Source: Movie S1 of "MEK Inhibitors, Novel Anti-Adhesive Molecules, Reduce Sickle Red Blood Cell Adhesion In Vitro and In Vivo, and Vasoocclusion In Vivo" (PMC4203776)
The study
The author treats human sickle red blood cells outside the body with inhibitors of MEK, the kinase that activates ERK1/2, or with vehicle only (sham), washes them, and tests how they behave with endothelial cells in flow chambers and in the blood vessels of living nude mice.

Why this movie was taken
It is the sham-treated (no inhibitor) sickle cell condition; other movies show inhibitor-treated sickle cells and normal red cells. An anaesthetised nude mouse with a dorsal skin-fold window chamber was given TNFα to induce inflammation; four hours later, sham-treated, DiI-labelled human sickle red cells were infused through the tail vein. Intravital fluorescence microscopy of subdermal vessels, greyscale, single panel; bright signal is the labelled human cells. Labelled cells moving too fast to resolve make a vessel look grey. Several clips from different locations and times are merged, so the view can jump. The study used 10× and 20× magnifications; which applies to each clip is not stated. No clock or scale bar is visible in the frames supplied; the frame interval is unknown.

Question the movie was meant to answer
How do sham-treated human sickle red cells behave in TNFα-inflamed vessels, and what is blood flow like there over time?

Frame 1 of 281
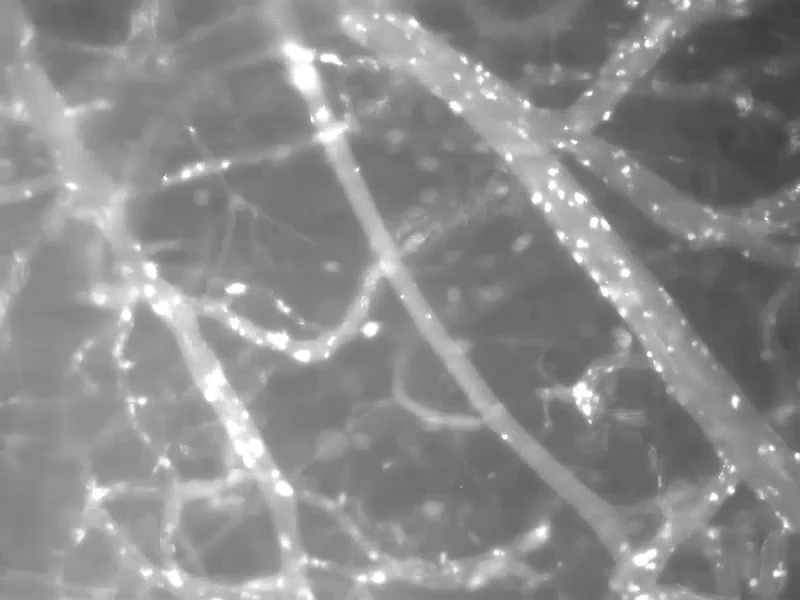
The subject is the skin microcirculation of a living mouse, in which arterioles feed capillaries that drain into venules, with human sickle red cells added to the mouse's own blood. Red cells normally slip past endothelium without sticking. TNFα switches endothelium to an inflamed state, raising adhesion molecules such as E-selectin, VCAM-1 and ICAM-1, mainly in venules. In other work, sickle cells carry active adhesion receptors, including ICAM-4, which binds endothelial αvβ3, and MEK/ERK signalling inside the cell promotes this adhesion. Here that pathway is left uninhibited, so the movie tests whether the cells attach and impede flow.

The network already holds many labelled cells that are stationary or slow enough to resolve. They stud the widest vessel, probably a venule, as separate points, many along its edges, which suggests wall attachment. In the close-up, larger bright masses sit in a medium vessel and its curved branch, probably cell aggregates that narrow the lumen, while small side branches hold strings of cells. The straight vessel between them is mostly uniform grey with few resolved cells along much of its length, consistent with fast flow and perhaps an arteriole, although a bright mass sits near its upper end. One frame cannot separate firm adhesion from slow rolling or transit; cells that hold position in later frames would.

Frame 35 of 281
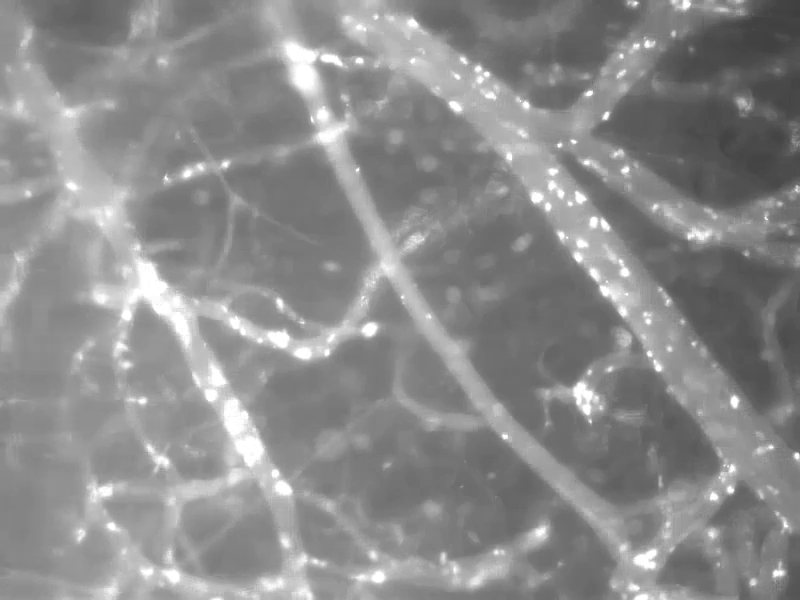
Many sickle cells are firmly attached rather than passing through, while flow continues around them. In the widest vessel most resolved cells, including the dense group below its branch point, keep the same positions throughout, which argues against rolling for these. Cells that do move there travel toward the end where its side branches have joined, and cells in one side branch move into it, so it is probably a collecting venule. One cell arrests beside an anchored pair around frame 25 and stays, a capture seen directly.

The medium vessel is narrowed but not sealed. Several masses stay fixed in it, while dense waves of cells travel past them from its far end toward its upper junction. The large accumulation there in the current frame is the latest wave arriving, so it need not be a new plug. Cells in the curved vessel and in a small side branch head for the same junction. One clump creeps along its side branch, enters the curved vessel's mouth and moves on into this junction, so not every clump is permanently lodged. The curved vessel's own masses hold, and the straight vessel keeps its grey column.

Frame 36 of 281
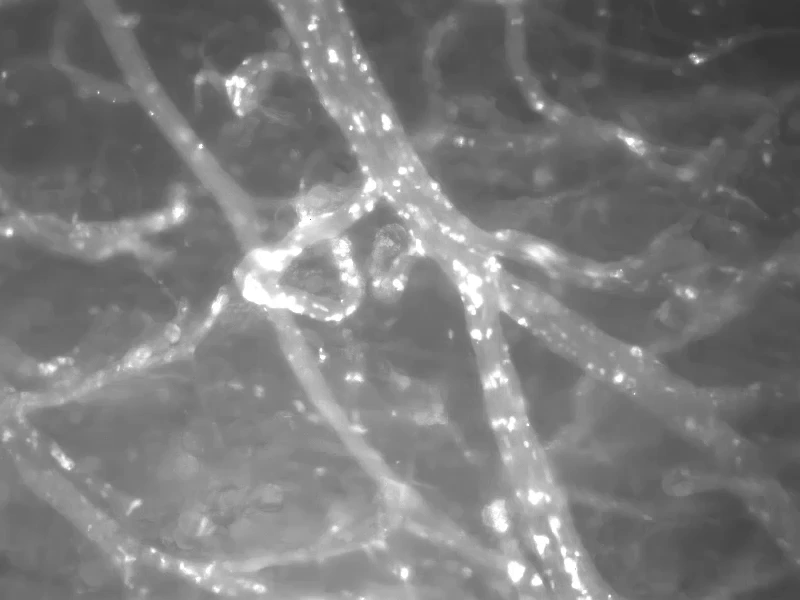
The view has jumped to a neighbouring, overlapping part of the same network, so differences across the cut are mostly a change of place rather than vessel responses. The overlap is still informative: the small curled vessel keeps its bright cluster of sickle cells, and the branch leaving the widest vessel still has cells at its mouth. Stable lodging is likely there, though the time elapsed is unknown.

Adhesion extends along the widest vessel into its branches, with larger clumps just beyond the branching region. Slow or disturbed flow at junctions probably gives cells more time to bind TNFα-activated endothelium, and attached cells may then catch others. The heaviest accumulation fills a connecting branch and part of its loop where they meet or cross the straight vessel, probably narrowing or blocking them. It looks larger than before the cut, but focus could contribute. The straight vessel continues beyond as mostly uniform grey, consistent with persisting flow.

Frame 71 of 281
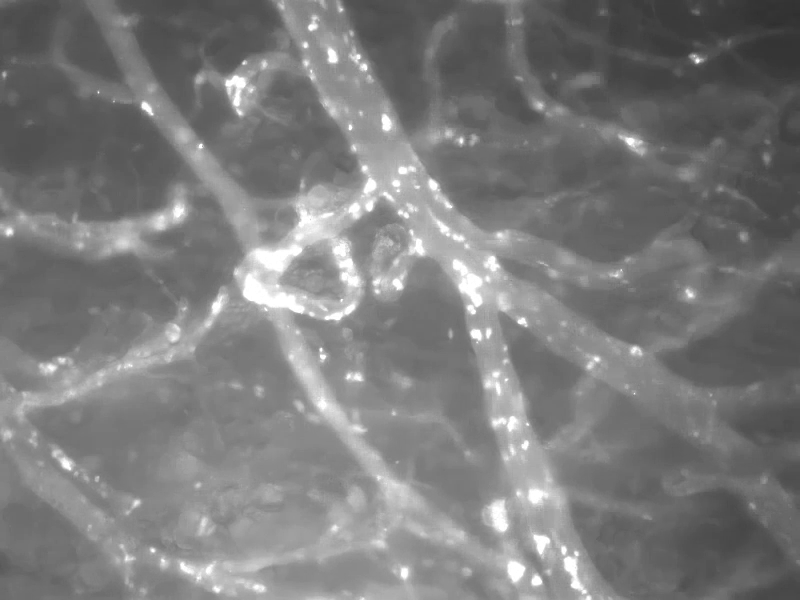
The sickle cells sort into an anchored population, a slowly creeping one and a fast one, and flow continues among them. Moving cells in all three branches travel toward the main junction and then on along the widest vessel, so these are tributaries of a collecting venule.

Along the venule and in the dense cluster where its branches meet, most cells and clumps hold the same places throughout, so their bonds to the wall or to one another withstand the passing blood. In the tributary beside the cluster, a drifting cell stops against a single anchored cell around frame 66 and stays, making a larger body. This is capture as it happens, perhaps cell to cell. In the wider tributary a clump creeps along the wall toward the junction by less than a cell's width per frame, probably rolling, and few cells stay put.

Small blurred groups also pass quickly down a faint vessel beside the venule. The mass in the connecting branch and loop neither clears nor clearly grows, but streaks still run in the connecting branch, so lodging there has not stopped flow. The straight vessel stays mostly grey.

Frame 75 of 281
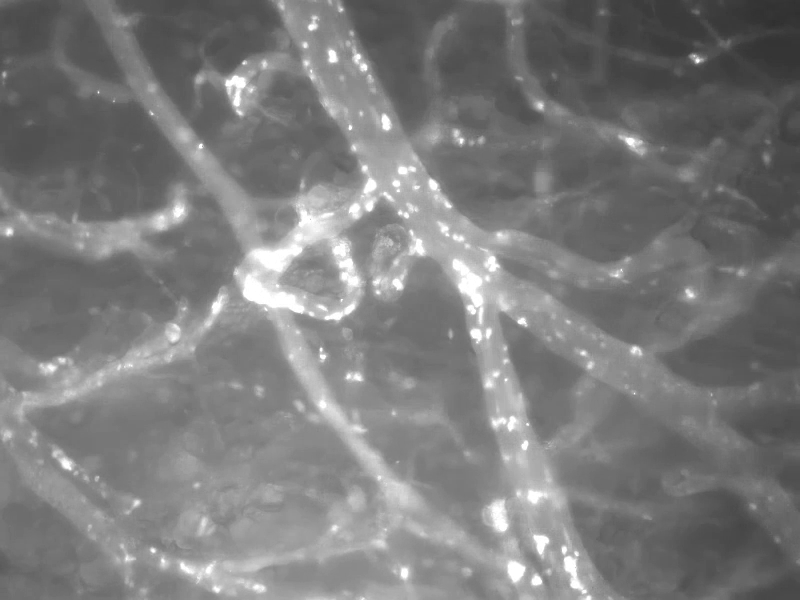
The branches carry blood into the widest vessel, so they are tributaries of a collecting venule. In the branch below the main cluster and in the narrower side branch, an elongated streak appears successively closer to the junction, in the same direction as earlier traffic. These are most likely single sickle cells or small clumps blurred by their own motion. The dense cluster thus sits where streams merge, where disturbed flow and TNFα-activated endothelium would probably favour capture.

The cluster, the cells along the walls and the mass in the connecting branch and loop all hold their places, while the streaks slip past their fixed neighbours. Blood therefore still drains through the narrowed lower branch. In the wider branch, a small group shifts only slightly toward the junction, probably rolling slowly. A bright body in the straight vessel vanishes by the next frame, consistent with fast transit there. In the faint vessel beside the venule, a blurred group of cells is advancing toward the upper side branch.

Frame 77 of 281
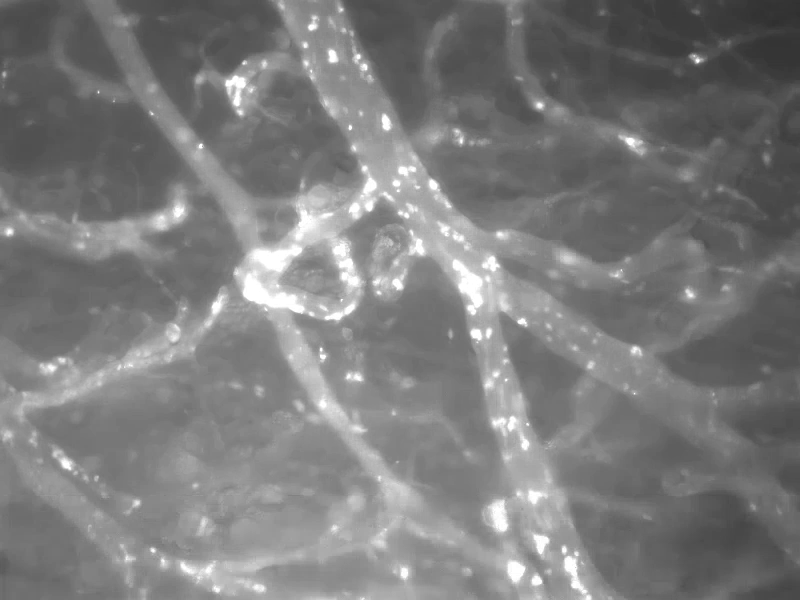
The anchored sickle cells outlast the passing ones again. The elongated streak beside the main cluster in the lower branch is gone by the next frame, while the clumps around it stay put, so at least one cell or loose clump probably cleared this narrowed junction without being caught. Faint streaks still appear farther down the branch, suggesting continued drainage.

The blurred group in the faint vessel beside the collecting venule has now reached the upper side branch, where it shows as a bright, diffuse body. It is probably the same group of cells. Its soft outline, compared with the branch's own sharp cells, suggests a vessel at another depth, so it may be crossing the branch rather than draining into it.

The mass in the connecting branch and loop neither grows nor clears, and the straight vessel keeps its grey column. Over so short an interval, this shows persistence but not progression toward blockage. The displaced strip in the intervening frame is image corruption, not altered flow.

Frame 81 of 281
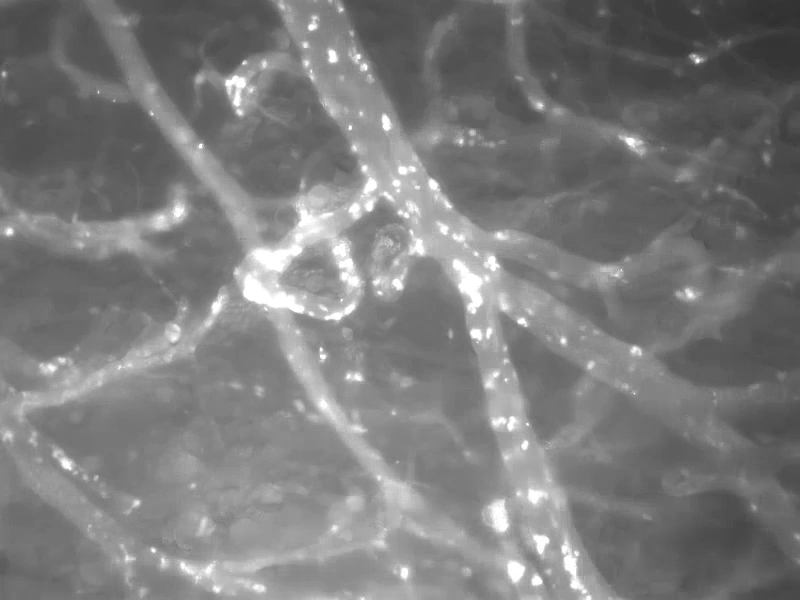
The faint vessel passes across the upper side branch rather than feeding it. The blurred group of sickle cells moves on from the crossing away from the collecting venule, against the branch's own traffic. By the current frame it leaves the branch at its bend, entering a small vessel on the far side. The same group stays visible in each frame, so this is one transit, not a series of deliveries. Its blur and opposite direction fit a vessel at another depth, perhaps a capillary or small arteriole supplying the tissue beyond. The group slows and stretches as it goes round the turns.

Near the main junction a short streak appears for a single frame, consistent with a cell sweeping into the venule. In the wider branch, several cells seen at the start are replaced, while one holds nearly the same place over the last three frames beside longer-standing neighbours. It may be newly captured, but a brief pause in rolling remains possible.

The main cluster, the cells along the lower branch and the connecting-loop mass stay fixed, showing retention without visible growth or clearance.

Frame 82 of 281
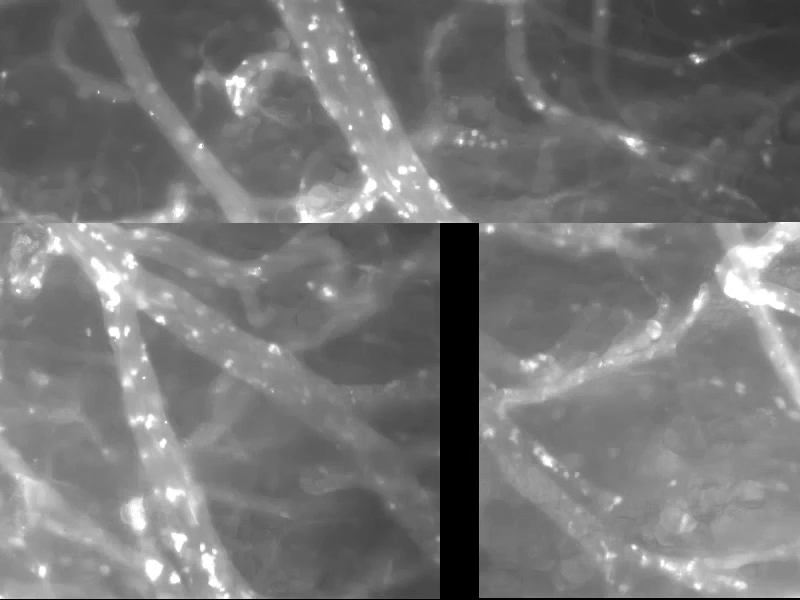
The network itself has not rearranged: the lower part of the image is displaced sideways by corruption, so the apparent break in the vessels is not a break or a loss of flow. Once that shift is allowed for, the sickle cells keep their anchored pattern. The main cluster, the paired clumps down the lower branch and the visible part of the connecting-loop mass all match their earlier places, as do the cells along the collecting venule and in the curled vessel. Their attachments therefore still hold over this short step, with no visible growth or release.

In the wider branch a few cells also stay put. The blurred group of cells has moved on: it has left the upper side branch and now fills a small U-shaped vessel beyond the bend, so it is still travelling away from the venule. A small vessel beyond the venule looks faintly greyer, but the image sharpened at the same moment, so this is not good evidence of new perfusion.

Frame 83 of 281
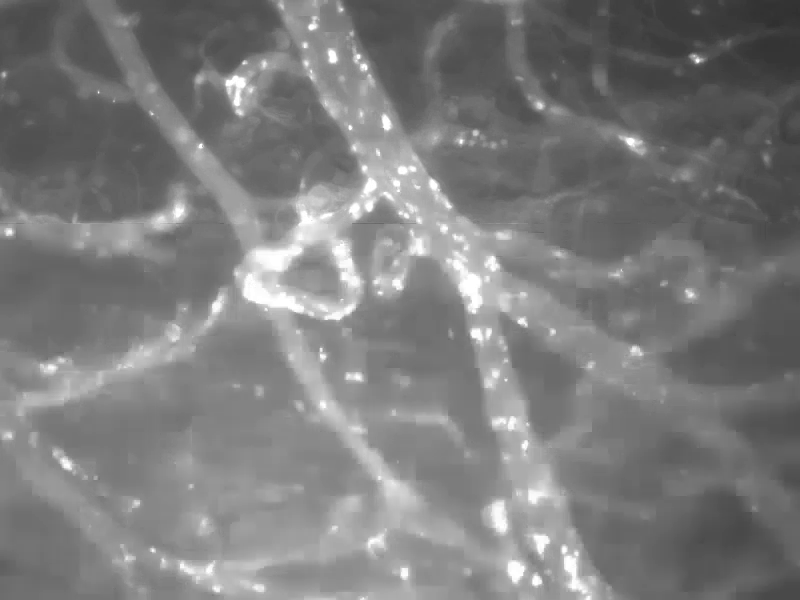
The sickle cells keep their anchored pattern, and the vessels did not rearrange: the large apparent change is only the displaced image returning to register. Once the shift is undone, the main cluster, the paired clumps down the lower branch and the larger masses near its far end match their places in the previous frame. Several cells in the wider branch hold too. The attachments therefore still resist the passing blood, with no clear capture or release.

The whole connecting loop is visible again and remains packed with labelled cells, so its mass has persisted. Beyond it, the straight vessel still carries a continuous grey column, consistent with ongoing flow of unresolved cells despite the heavy lodging where the two meet or cross. The upper side branch is clear of the blurred group, and a faint patch in the small vessel beyond its bend is probably that group moving on. This frame is coarsened by compression, so small cell-sized changes cannot be trusted.

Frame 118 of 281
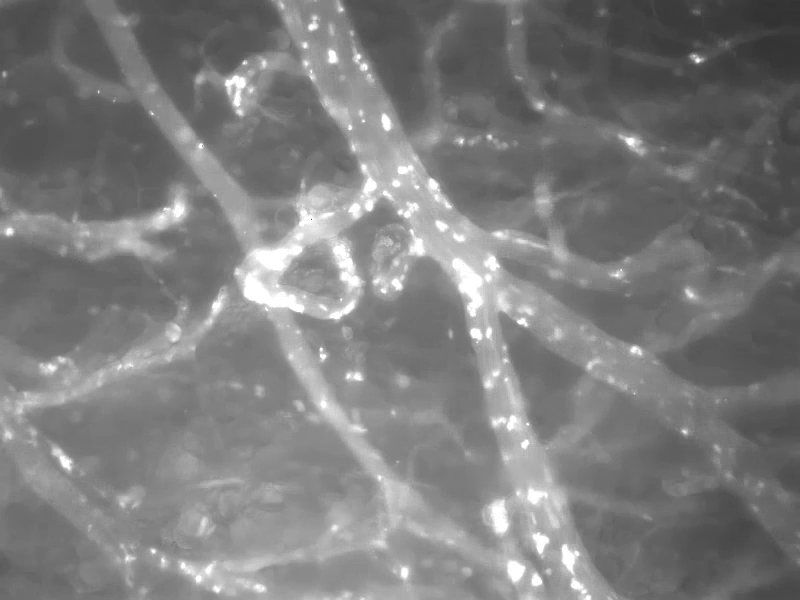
A long column of sickle cells has run down the faint vessel and stopped where that vessel crosses the upper side branch. Smaller groups come through it first, around frames 91 to 97, passing the crossing. The column enters near frame 106 as a blurred body, advances rapidly for a few frames, then its front halts at the crossing while its rear only creeps forward. This is the clearest arrest of a moving mass so far. The cells may be jamming at a turn or narrowing, by adhesion, stiffness or packing. A streak in the side branch near the column's front late in the interval could be cells escaping into the branch, but similar streaks ran there while the vessel was empty, so it is more likely the branch's own traffic.

Most anchored cells persist. The main cluster looks slightly larger, consistent with slow gain. The clump on the lower branch and the packed loop remain, although one elongated clump shifts within the loop and streaks cross the connecting branch. In the wider branch, the cell that seemed newly held moves on toward the junction, so it had only paused, and many others creep the same way.

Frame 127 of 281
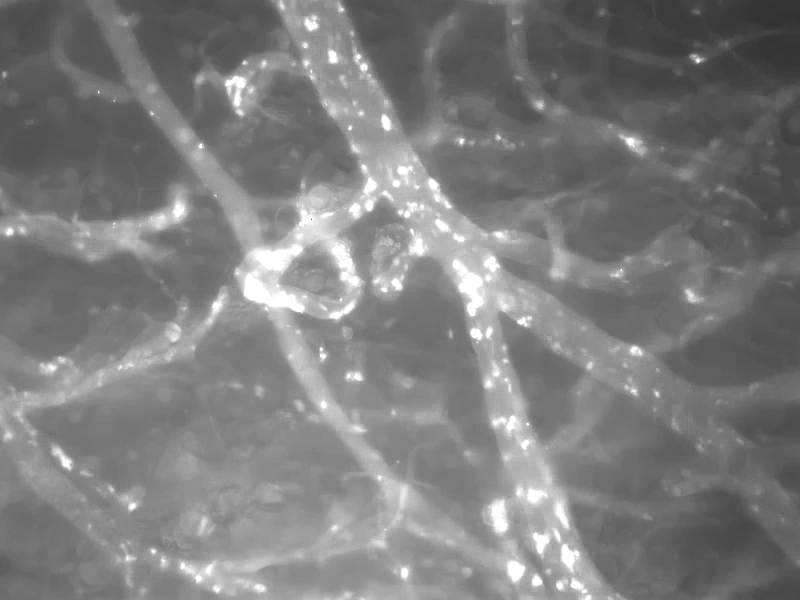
The column of sickle cells remains stalled where the deeper vessel crosses the upper side branch. Its front holds the same place, while its rear closes up by a few cell widths, so the column shortens into a bright patch at the crossing. Cells are probably packing together against an obstruction, though slow leakage past its front, or turning out of the focal plane, could also shorten it. No later group comes through this vessel in the interval, whereas several did before. That fits local obstruction, but supply could simply have paused. The column's leading part extends slightly across the branch at the end, so it may still be creeping.

The streak in the side branch fades, and a bright body where that branch enters the venule stays, so it is probably an adherent cell. Short streaks also appear in the venule beside fixed cells, showing that its lumen still drains. A small capillary by the lower junction of the straight vessel brightens late, possibly from a passing group.

The main cluster, lower-branch clumps and packed connecting loop persist without visible release.

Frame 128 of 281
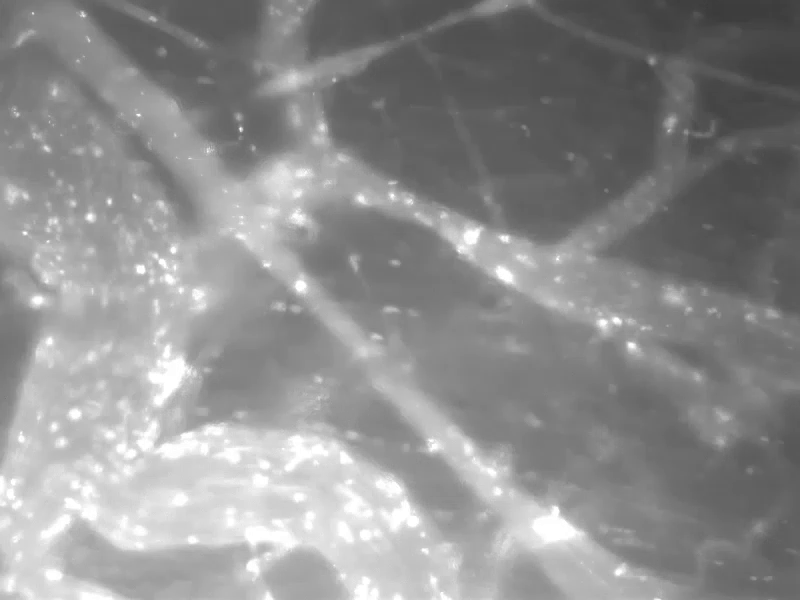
The movie has cut to a different vascular bed, so the abrupt change is one of place, and possibly magnification, rather than a vessel response. The earlier cluster and loop can no longer be followed.

The same sorting of sickle cells seems to recur here. A very wide vessel and its large curved branch hold many resolved cells, with dense groups along the curved wall and a large clump near where the two meet. Their calibre and slow cells would suit venules, but one frame gives no flow direction, so dividing arterioles are not excluded. Capture on TNFα-activated endothelium, helped by slower or disturbed flow at the junction, would fit. Faint streaks run along the curved branch's lumen, so unresolved cells are probably still flowing between slower or attached ones.

The long, straight vessel is mostly uniform grey with few resolved cells, suggesting faster flow and perhaps an arteriole. A bright mass lies near its lower end, possibly an aggregate in it or in a vessel crossing there. One frame cannot establish which cells are anchored.

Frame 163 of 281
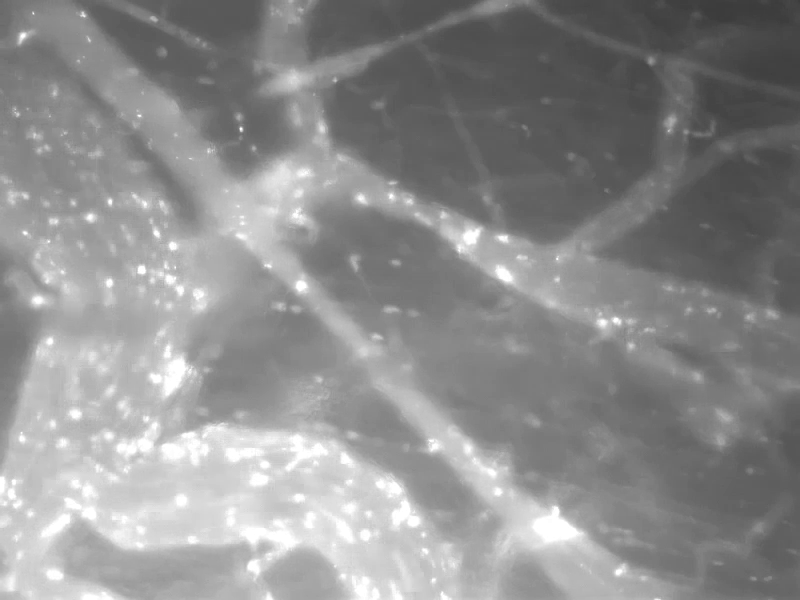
In this second vascular bed, too, sickle cells are anchored, creeping or fast, and the stream divides. Moving cells in the widest vessel go past the clump and onward, while those in the curved branch head away from the same junction, so one supply feeds both arms. That fits a dividing arteriole, or a cross-linked venous network; the flow pattern does not support two venules merging here.

The widest vessel's moving cells can be followed from frame to frame, many advancing less than a cell's width each time. They probably roll or tumble along TNFα-activated endothelium, with some faster cells among them. In the curved branch a large bright body, probably a circulating clump, sweeps round the bend near frames 149 to 155, roughly ten times faster.

Many cells on the branch's outer wall, the two masses in the medium vessel and the aggregate near the straight vessel's lower end hold throughout, so firm attachment or lodging is supported. The medium vessel runs away from the straight vessel and is joined by a side loop. The junctional clump keeps its place but its brightest area shrinks by about a fifth, so some of its cells were probably lost or shifted.

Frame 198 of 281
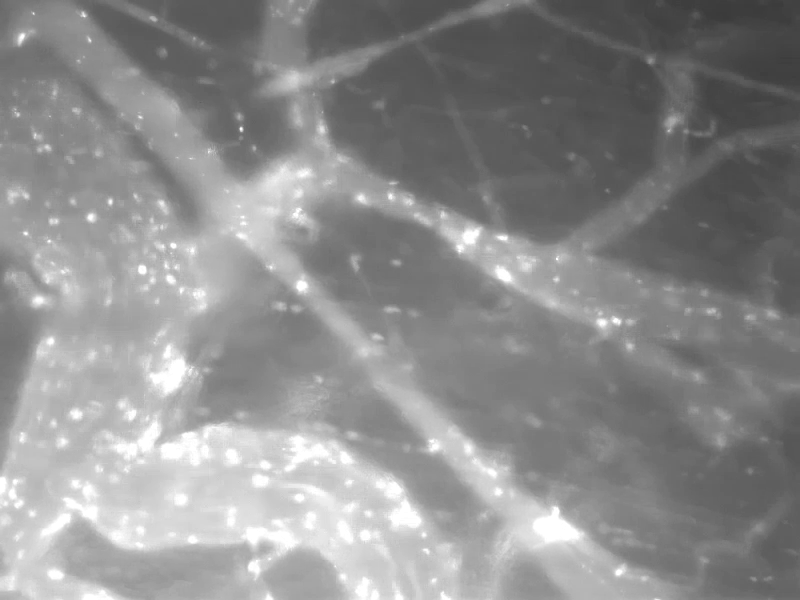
The moving sickle cells travel through this second bed in uneven groups, while the anchored ones stay. The file of cells above the clump is a procession: its members advance slowly along the side of the widest vessel, away from the clump, some pausing for many frames before speeding up. This stop-and-go motion fits rolling with short-lived bonds to the endothelium. The number of moving cells in that vessel's upper part changes little overall, so traffic has neither cleared nor stalled.

The bright curved band near the junction early in the interval is another large body, probably a clump, turning into the curved branch and away along it. Long streaks recur there between fixed cells, so blood still flows quickly through this lumen.

Many cells along the outer wall, the two masses in the medium vessel and the aggregate near the straight vessel's lower end persist. Their bonds thus outlast the changes in traffic. The junctional clump regains part of the bright area it had lost, so attachment there is probably exchanging cells rather than frozen.

